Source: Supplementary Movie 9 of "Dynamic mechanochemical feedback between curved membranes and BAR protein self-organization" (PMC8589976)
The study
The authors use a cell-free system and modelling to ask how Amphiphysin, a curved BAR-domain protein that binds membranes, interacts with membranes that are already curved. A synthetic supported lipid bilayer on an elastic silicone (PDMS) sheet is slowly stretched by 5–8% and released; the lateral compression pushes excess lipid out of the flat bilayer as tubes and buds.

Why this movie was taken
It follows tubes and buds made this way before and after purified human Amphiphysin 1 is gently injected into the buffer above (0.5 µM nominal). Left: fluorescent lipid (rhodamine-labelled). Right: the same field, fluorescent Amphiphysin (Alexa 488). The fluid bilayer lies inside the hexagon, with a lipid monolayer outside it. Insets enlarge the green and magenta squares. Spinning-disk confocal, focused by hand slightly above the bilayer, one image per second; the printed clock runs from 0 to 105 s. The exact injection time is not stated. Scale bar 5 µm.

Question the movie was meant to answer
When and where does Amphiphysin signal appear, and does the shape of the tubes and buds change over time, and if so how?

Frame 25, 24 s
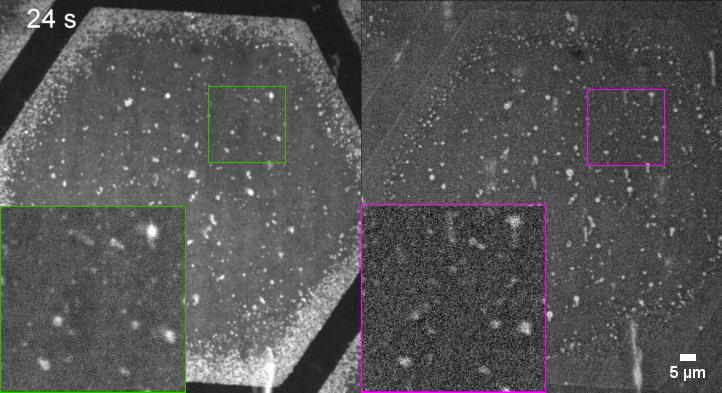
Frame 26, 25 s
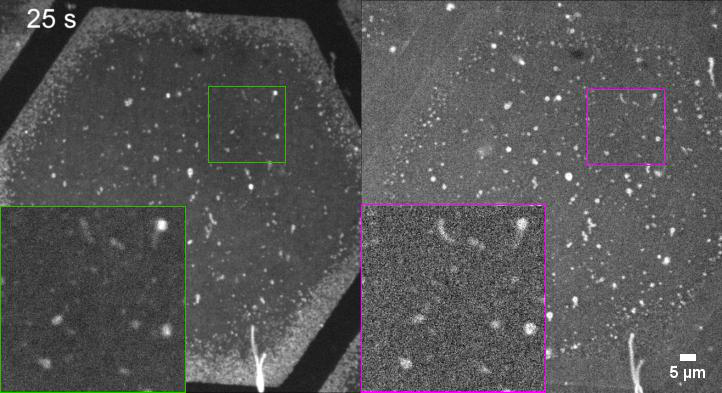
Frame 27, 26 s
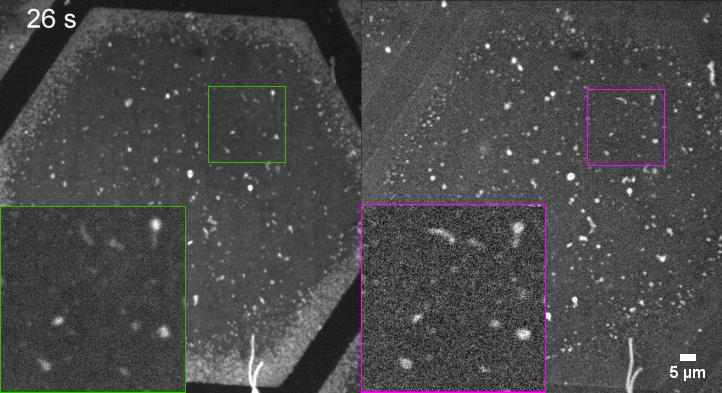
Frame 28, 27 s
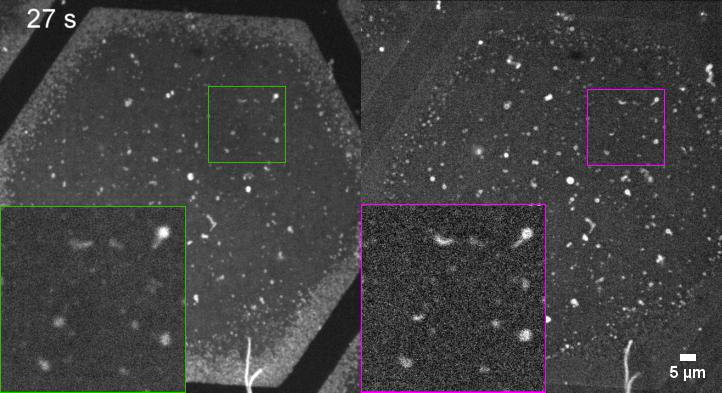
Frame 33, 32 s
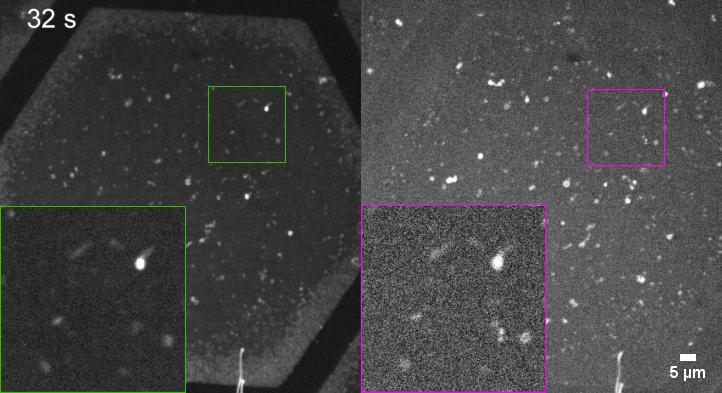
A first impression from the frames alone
Anchored tubes share one polarity, downstream of a slow drift, so residual injection flow may orient and help pull them. Seen: at 24-27 s the stalked bud in the enlarged region lies above its anchor. By 30-32 s it and the central bud have swung to the opposite side. From about 40 s the main elongating structures have their fixed end at the upper right and their head or free tip toward the lower left, apart from transient kinks. A bright two-lobed Amphiphysin particle appears to drift the same way from about 30 to 58 s, roughly 40 µm by my reading of the contact sheets, perhaps slowing. A smaller particle in the enlarged region moves the same way at 39-45 s, and the beaded thread later advances that way. Thermal swinging would give random directions. Inference: a residual, possibly decaying buffer flow pushes the heads. Drag on a head could draw out membrane, with Amphiphysin easing or stabilising the tube. The notes treat growth as protein-driven only, so this is a confound or a co-driver. Flow alignment would also affect any judgement of stiffness from bending.

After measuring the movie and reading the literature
Leftover injection flow orients long membrane tubes
In this one movie, after the protein is added, loose particles drift together across the membrane for about a minute and three of three cleanly measured long anchored tubes point the same way like wind-vanes; that the drift sets their direction is likely, but that it makes them grow is untested.

What could not be tested comes first. No movie switches the flow off, reverses it, or injects an inert protein onto buds at a measured flow. Whether flow lengthens the tubes is therefore untested, and injection as the source of the drift is inferred.

What is seen is a drift. The bilayer is still (within 0.1 pixel), but loose particles above it move together to the lower left: R up to 0.97 between 29 and 50 s, about 1.5-2.3 µm/s. The drift weakens after 70 s and has no common direction in the protein channel by 90-106 s. Frame shuffling removes it (R=0.03), and the paths are plain by eye.

Three of three long tubes with a reliable anchor take the drift heading. The inset head swings to the other side of its anchor between 29 and 30 s and stays at 209-256 degrees; the central and left tubes follow. Fans before injection opened in various directions. A fourth anchor, the tailed bud, could not be verified.

Several measurements do not fit simply. Before 29 s tubes pointed up while the few tracks were mixed. The central tube settled only after about 34 s. Drift at 50-55 s (n=5) differed from the inset tube. Tubes kept their heading after the protein-channel drift had faded, which slow rotation of long tubes could explain (inference). Among all elongated objects order exceeded chance only at about 34-55 s in lipid.

Elsewhere, one of four other injection movies (Movie 15) shows tubes lining up around the injection label, order up to 0.96, with the displayed protein panel dark. Sustained particle drift was convincing in none of four, apart from a few weak bins. The claim is therefore about this movie, not the method in general.

For growth, the inset tube lengthened at 0.37-0.46 µm/s while drift varied from 1.3 to 2.2, then at 1.0 µm/s with drift 1.2 and its head faded. With a drag estimate of hundredths of a piconewton (inference), this speaks against flow as the main motor. But growth coincides with the drift and Movie 15's tubes looked longer at injection, so a contribution is not excluded.

The paper models delivery by diffusion; in peer review the authors say tubes would align with an imposed flow. Elongation at 0.5 µM is reported at 365-550 nm/s against 20-75 nm/s at lower doses, and this movie is cited for thermal tube fluctuations. Flow here is a possible confound for both, and no passage I read reports it; Supplementary Note 1 was unavailable.

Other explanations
1. Flow also pulls membrane, with Amphiphysin lowering the force (about 25%). For: growth is downstream, occurs during the drift, and the inset plateaus near 24 µm from about 68 s as drift falls to 0.88 then 0.33 µm/s; the central tube's 0.31 then 1.22 µm/s and left tube's 0.04-0.20 µm/s give no consistent relation either way. Drag along a lengthening tube could replace drag on the head. Against: no rate-flow match in the inset tube, force estimate, Movie 15. The plateau may be exhausted lipid or a trace limit at the inset edge.
2. Flow speeds protein delivery; compatible with the best explanation, untested. For: structures carry signal at 22 s, soon after the label; diffusion at an assumed 50 µm²/s would cover only tens of µm. The true injection time and needle distance are unknown.
3. Thermal swinging with chance agreement (about 3%). Against: R=0.96-0.97, shuffle 0.03. For: only three tubes.
4. Stage or PDMS drift (<1%): registration within 0.1 px.
5. Direction set by pinning or residual strain (about 7%). For: tubes keep direction after the drift fades, and the central tube lagged. Against: the inset head reversed round its anchor within 1-2 s and free particles share the heading.
6. Evaporation or thermal convection as the source instead of injection (about 10-15%). Against: onset with injection, decay. For: sustained drift did not repeat in 4 other injection movies.

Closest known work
Nearest paper opened: PMC8589976 (source, with its peer review file). Same: states that such tubes would align with an imposed flow. Different: treats its injection as diffusion only. Left as new: measured drift in one injection and the matching heading of three tubes.
Not opened, abstracts only: PMC4928115 (2-30 µm tethers on neutrophils rolling in high shear; cells, much stronger flow); PMC8517973 (membrane-bound liposomes pushed by shear; no tubes, no BAR protein); PMC10520655 (lipid nanotube templates for fission imaging).
Searches 32-34, 36, 37, 39 found no paper on injection flow as a confound in BAR-protein tube growth; they cover titles and abstracts in the open archive only.

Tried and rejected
Space-time correlation pinned to its 4 px exclusion radius. Greedy tracker linked static spots (only long straight paths used). Polar intensity at the inset anchor was contaminated after 42 s (193-261 deg, up to 41 deg scatter), so the traced tip was preferred. Length slopes after 68 s are unreliable (inset -1.11 and -0.11, central -0.40 and -0.15 µm/s) because the trace breaks; the central tube's 1.22 µm/s at 50-58 s may include merging. Tailed bud angle rejected for a bad anchor. Movie 15's apparent lengthening at injection (summed length 80-113 px before, about 150-190 px in most frames after) goes in favour of flow stretching, but tilting of upright tubes into the focal plane or refocusing would do the same, so it was not counted as growth. Movie 15's order before injection was already 0.18-0.71 per frame and did not stay high after (0.29 at 24 s), so only the jump at 16-21 s is used.

